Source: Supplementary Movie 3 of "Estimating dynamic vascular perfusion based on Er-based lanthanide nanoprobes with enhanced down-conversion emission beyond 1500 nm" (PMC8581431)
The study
The authors make Er-DCNPs, PEG-coated nanoparticles that emit near 1530 nm when excited at 808 nm, and test them for live fluorescence imaging of blood and lymph vessels in mice, including models of peripheral artery disease.

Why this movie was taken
It is part of the tests of dynamic imaging, here in the lymphatic system. The belly of a mouse (strain not stated for this experiment) was opened and the skin fixed at the sides. About 10 µL of probe was injected into a lymph node; the methods say subiliac, the figure legend says popliteal. Single greyscale panel, 640 × 512 pixels, from an InGaAs camera collecting light beyond 1500 nm; brighter means more probe signal. There is no second marker and unlabelled tissue is expected to be nearly dark. Exposure 100 ms per image; 8 frames. The frame interval and scale are not given, and no clock, scale bar or labels are printed.

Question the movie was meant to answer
After local injection, where does probe signal appear, does it change position or extent over time, and how clearly does it stand out from the background?

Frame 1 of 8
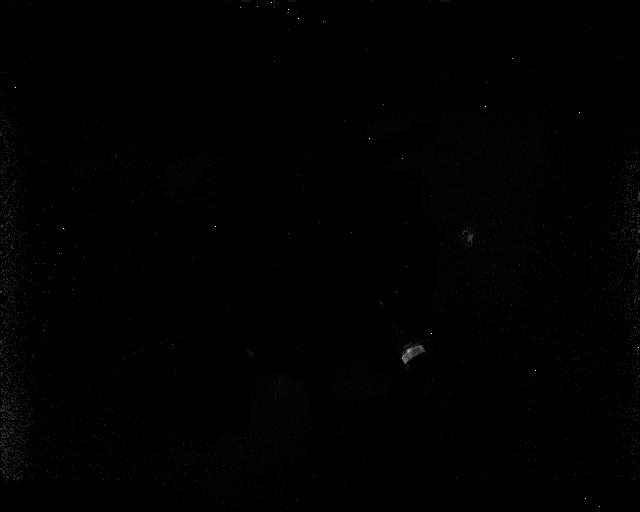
The lymphatic system of the mouse drains tissue fluid into blind-ended capillaries, then through collecting vessels to lymph nodes, and finally back to the veins. From other work, collectors are divided by one-way valves, and their muscle-wrapped segments contract rhythmically, so lymph moves in pulses, helped by outside pressure. In the node, lymph percolates through sinuses lined with macrophages and leaves by efferent vessels. PEG-coated particles injected into a node should resist sticking to cells and travel with this fluid, and the injection pressure itself can drive them on. The experiment asks whether the probe leaves the node and fills a downstream path that stands out from unlabelled tissue.

At this point no lymphatic vessel is filled well enough to be traced. The whole animal is almost dark, its tail and a forelimb only just legible against a paler support. A short, faint, slanted streak lies on the hind part of one flank, roughly where a subiliac node would sit and headward of the knee hollow where a popliteal node would be. The streak lines up with a brighter, compact, crisp-edged patch nearer the hind limb, so the two may be the tip and the mount of the injection needle, though a wet surface could also shine. The speckled glow farther to the side is not tissue: it sits beyond the body outline and is a fixed camera pattern. The system therefore appears to be before, or at the very start of, detectable filling.

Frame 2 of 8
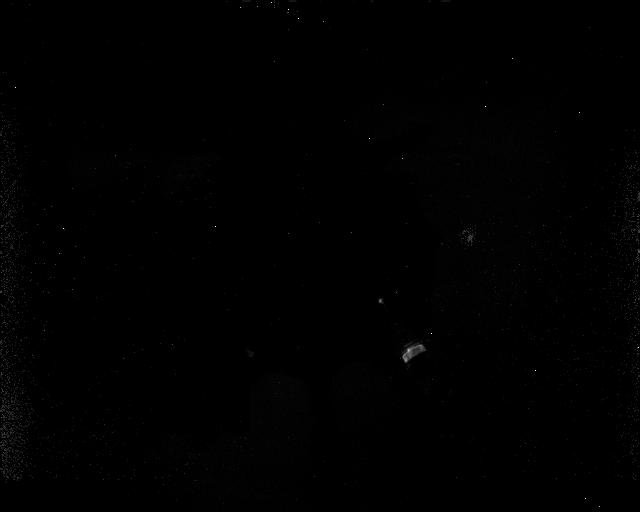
A small amount of probe has probably just entered the tissue, though no lymphatic vessel is carrying it visibly yet. What was a faint, slanted streak in the previous frame is now a brighter, compact spot, while the diffuse glow farther to the side and the surrounding tissue are essentially unchanged. Such local brightening fits the first few particles collecting at the injection site, where fluid would have to fill the node's sinuses before pressure could push it into an efferent vessel.

A very faint trace points from the spot toward the crisp-edged patch, which shifts slightly. This makes me suspect that the patch is the injection device and the spot lies near its needle tip; if so, the patch is not a node. A changed reflection from the needle or wet tissue could also brighten one point, so probe entry remains provisional until the signal grows or spreads along an anatomical path.

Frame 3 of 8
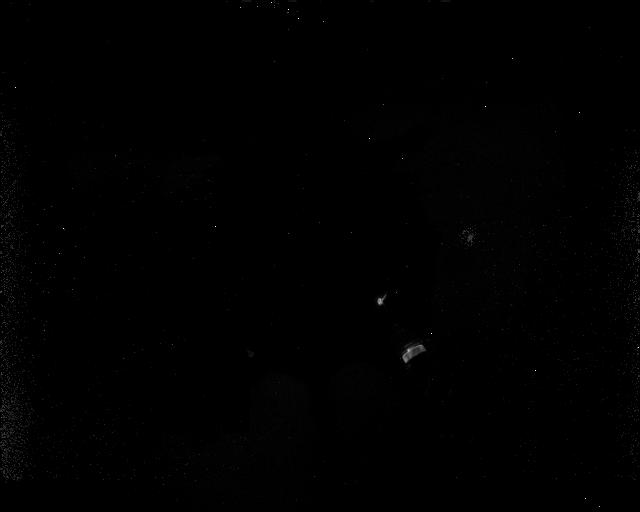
The injected node has probably begun to empty into a lymphatic vessel. The compact spot is now larger and brighter, and a thin, short process has grown from one side of it, angled away from the crisp-edged patch and pointing headward along the flank. Growth of the spot together with a narrow outlet makes probe entry much more convincing than a changing reflection. Probably the node's sinuses have filled enough for injection pressure to force fluid into a single low-resistance channel, where walls keep the particles in a line; leakage into loose tissue would more likely spread as a halo.

The process leaves at a clear angle to the faint trace seen earlier, so it is unlikely to be the needle itself. Whether it is an efferent lymphatic, a backfilled afferent or a small vein leaving the node cannot be told from so short a length. A headward course would suit drainage from a subiliac node, whose efferent vessels run to the proper axillary node in another mouse model (PMC5007471), but the direction of so short a piece is weak evidence.

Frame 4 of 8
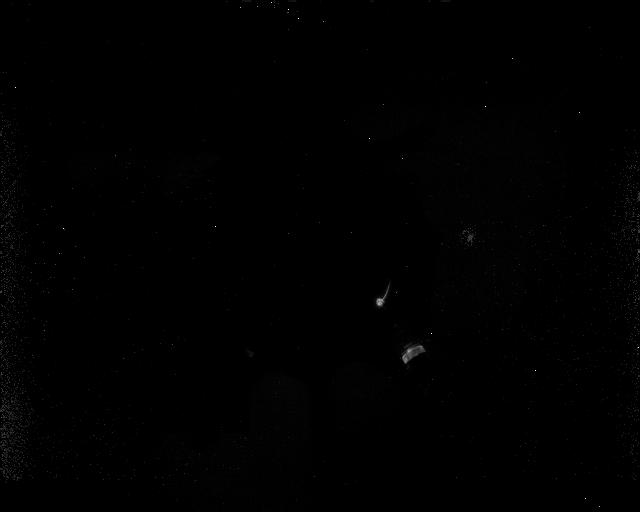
The lymphatic vessel is filling further from the node: probe has advanced along the same channel, roughly doubling its visible length while staying narrow and bending in a smooth curve. Extension from an unchanged origin, with no halo, strongly supports flow inside an existing walled vessel, probably driven mainly by injection pressure. Contraction of the vessel's muscle could contribute, but no pulse or valve-related beading is visible.

The source spot has also become larger and rounder, and its total signal is about one and a half times that of the previous frame, so probe is probably entering the node faster than this outlet removes it. Its mottled interior could reflect sinuses filling around cell-packed cortex, though the detail is too close to pixel scale to say. The line dims toward its tip, as expected if the leading probe mixes with resident lymph, or if the vessel narrows or runs deeper.

The curve keeps the vessel running headward along the flank, still consistent with outflow from a subiliac node.

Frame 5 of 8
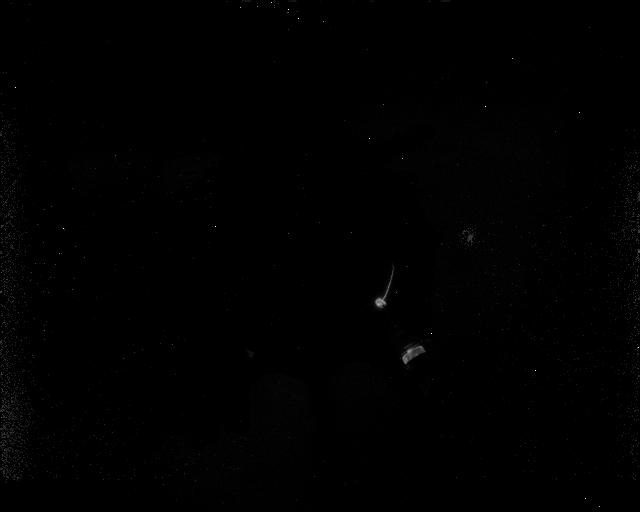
The lymphatic vessel keeps carrying probe away from the node. The filled length has nearly doubled again, and this step is longer than the last, so the front is not slowing if frames are evenly spaced. Such steady passage, without a visible stop or side branch, suits a channel whose valves open along the flow; closed valves would normally resist backfilling of an afferent vessel. This favours an efferent path, though injection pressure can force valves and the downstream end is not yet in view.

The vessel stays thin and nearly even along its length, so its wall is probably retaining the particles, with no detectable leakage. Only the leading end fades and bends slightly, consistent with dilution in resident lymph or a change of depth.

The node's signal has spread unevenly into a small lobe on the side facing the suspected needle, next to a dark notch that lies on the needle's own line. The lobe may be another sinus region filling, or a little leakage at the puncture, and the notch may simply be where the needle hides the probe beneath it.

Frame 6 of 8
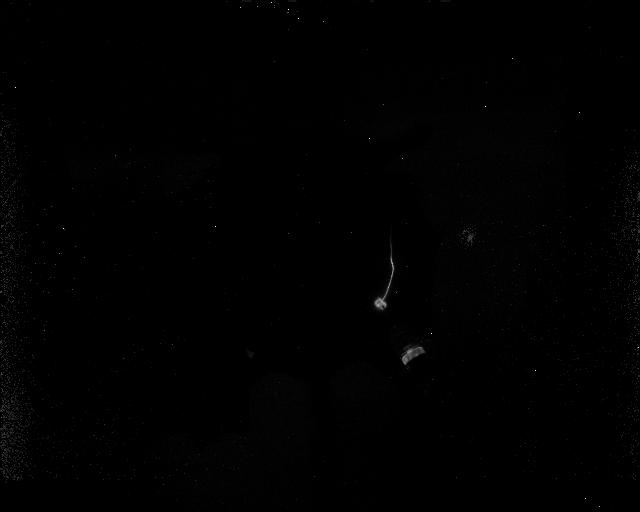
The lymphatic vessel is now filling faster: probe has passed a slight bend, of about 20 degrees, and run on headward, lengthening the visible line by about 60 to 75%, depending on how faint a tip is counted. The step is longer than the last one, by about a quarter to four fifths, if frames are evenly spaced. Resistance to outflow has probably dropped or injection pressure has risen. Valves opening ahead of the fluid could contribute, though none can be seen.

The segment at the bend, which was the faint tip before, is now among the brightest parts, while the fade has moved to the new front. That favours dilution at the leading edge over my alternative of a deeper vessel there. Flow that is fastest along the vessel's centre would draw out such a taper, and movement during the exposure may add to it. The bend probably follows the vessel's anatomy.

The node's side lobe is larger. The dark gap beside it still lies on the line of the suspected needle, so it may be the needle's shadow rather than an unfilled part of the node; uneven sinus filling and puncture leakage remain possible. The vessel still shows no leak or branch.

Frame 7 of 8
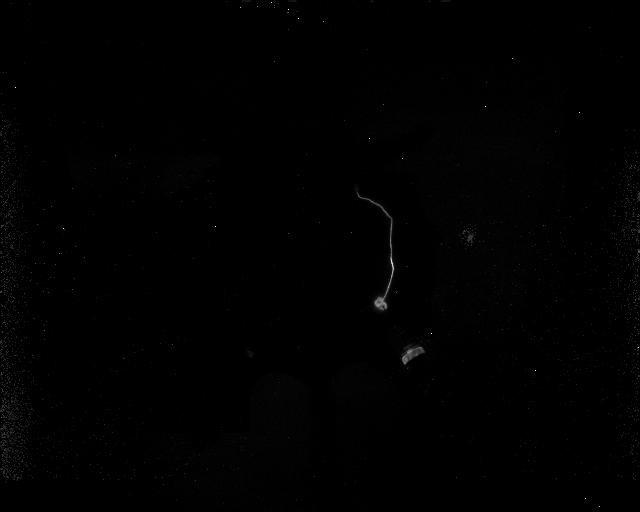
The lymphatic vessel is now passing probe along a long, winding course. The filled length grows by 70 to 110%, depending on how faint a tip is counted, and this is the longest step yet if frames are evenly spaced, so neither the node nor the vessel's valves are visibly holding flow back. Probe runs headward along the flank, then turns through a corner, a gentle curve and another abrupt turn toward the forelimb root without spilling sideways, which strongly supports an existing walled route. The course matches the path from subiliac to proper axillary node, which favours an efferent lymphatic. A vein also links these regions, and fluid injected into a subiliac node can enter both it and the efferents (PMC5007471), so a vein is not excluded by shape alone.

The earlier faint tip has become a continuous line, further support for dilution at the front. The new end fades into a slightly wider haze: perhaps the vessel diving into scattering tissue, or a first trace in another node, though it is too weak to tell. The stretch at the first bend stays brightest in the same place, so it is probably a wider or shallower segment rather than a travelling pulse.

The node's side lobe has become more hook-shaped around the dark gap, which is still on the needle's line; leakage is not excluded.

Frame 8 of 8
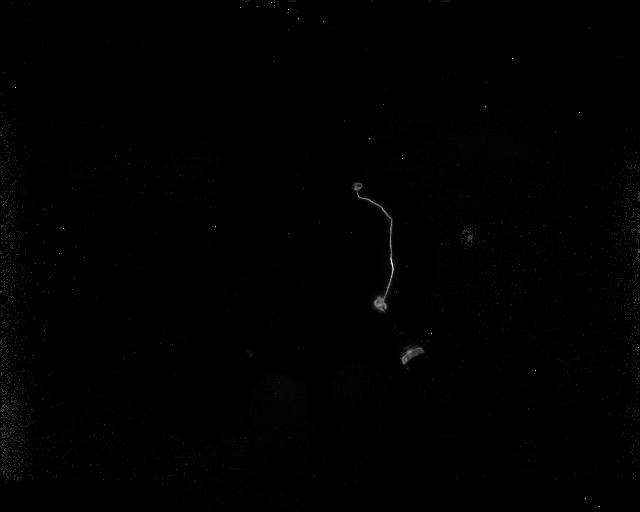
Lymph carrying the probe has probably reached a second node. Where the vessel faded into a haze near the forelimb root, there is now a small ring, brightest where the vessel enters and with a darker centre. Lymph arriving by an afferent vessel enters the subcapsular sinus, beneath the node's capsule, before percolating past the cell-packed cortex, so early filling would outline a node in this way. In another mouse model, dye sent from the subiliac node filled the marginal sinus of the proper axillary node and spread into its cortex (PMC5007471). This favours a node over my alternative of a vessel diving deeper, and an efferent lymphatic over a vein, where blood would be expected to sweep probe onward. A tight vessel loop could look similar at this resolution.

The route keeps its course, but its far half becomes about 30 to 60% brighter, as more concentrated probe follows the diluted front. The front itself advances far less than in the last step, as expected when a narrow stream enters a wider, more resistant sinus; no onward vessel is visible. The injected node's side lobe has partly closed its dark gap, and a faint tail now extends along the line of the suspected needle. That tilts the reading toward some leakage or backflow at the puncture, though sinus filling remains possible.

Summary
Lymph enters a node by afferent vessels, seeps through sinuses and leaves by efferent vessels, whose valves favour one-way flow toward the next node and the veins. Here injected probe traces that drainage. The frame interval is unknown, so timing is by frame number.

In frame 1 no vessel is traceable. A compact spot, probably the injected node, brightens in frame 2, and a single narrow outlet appears in frame 3. The vessel fills progressively in frames 4 and 5, passes a slight bend in frame 6 and follows sharper turns in frame 7. In frame 8 its far end opens into a small ring, probably a second node beginning to fill, while the far half of the vessel brightens. Against the faint body outline, the route runs from the hind flank headward to the forelimb root. That fits subiliac to proper axillary drainage (PMC5007471) better than a popliteal injection. Meanwhile the injected node enlarges, with a side lobe facing the suspected needle that could be sinus filling or puncture leakage.

Injection pressure is probably the main drive. Neither valves nor wall contractions are visible, so their contribution remains unknown.

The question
The movie answers partly. Where and how the signal changes is clear: probe appears at a compact site (frames 2–3), extends along one narrow channel (frames 3–7) and reaches a ring-shaped structure (frame 8). The growing, fixed route shows transport inside a vessel, with no detectable leakage along it. That it is a lymphatic and not the accompanying vein rests on its course and the ring at its end.

Vessel and nodes stand out well from nearly dark tissue, best in frames 6–8. Tissue beside the vessel reads essentially zero because the display is cut to black, so a true signal-to-background ratio cannot be obtained. Brightness alone does not identify probe: a crisp-edged patch, probably part of the injection device, is about as bright as the injected node, and the speckled glow beside the animal is a fixed camera pattern that recurs at the same place in another movie of the study. Speed and physical distance cannot be determined.

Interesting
First, the far structure fills as a ring with a darker centre, brightest at the vessel's entry (frame 8). This could be subcapsular sinus filling before the cortex, or a vessel loop. I am moderately confident it is a node, probably the proper axillary. Longer imaging, then sections stained for LYVE-1 and the macrophage marker CD169, would test this.

Second, the front's advance per frame increases through frame 7, then drops sharply at the ring. Injection pressure may have risen or outflow resistance fallen, before a node slowed the stream. Confidence is low, because frame spacing is unknown and the faint tip makes each step uncertain. Timed imaging with a pressure-controlled pump, with and without blocking vessel contraction, would separate these causes.

Third, the injected node's dark gap stays on the needle's line (frames 5–8), and a faint tail appears along it in frame 8. The gap may be the needle's shadow and the tail leakage or backflow at the puncture, rather than node structure. Confidence is moderate for the alignment and low for the cause. Withdrawing the needle while imaging, then sectioning the node, would test it.

Fourth, the first bend is the brightest part of the vessel from frame 6 to frame 8. It may be a wider or shallower segment, perhaps near a valve; a travelling pulse is unlikely. Confidence is moderate that the feature is fixed and low on its cause. Whole-mount staining for PROX1, which is high in valve endothelium, with depth imaging would test it.

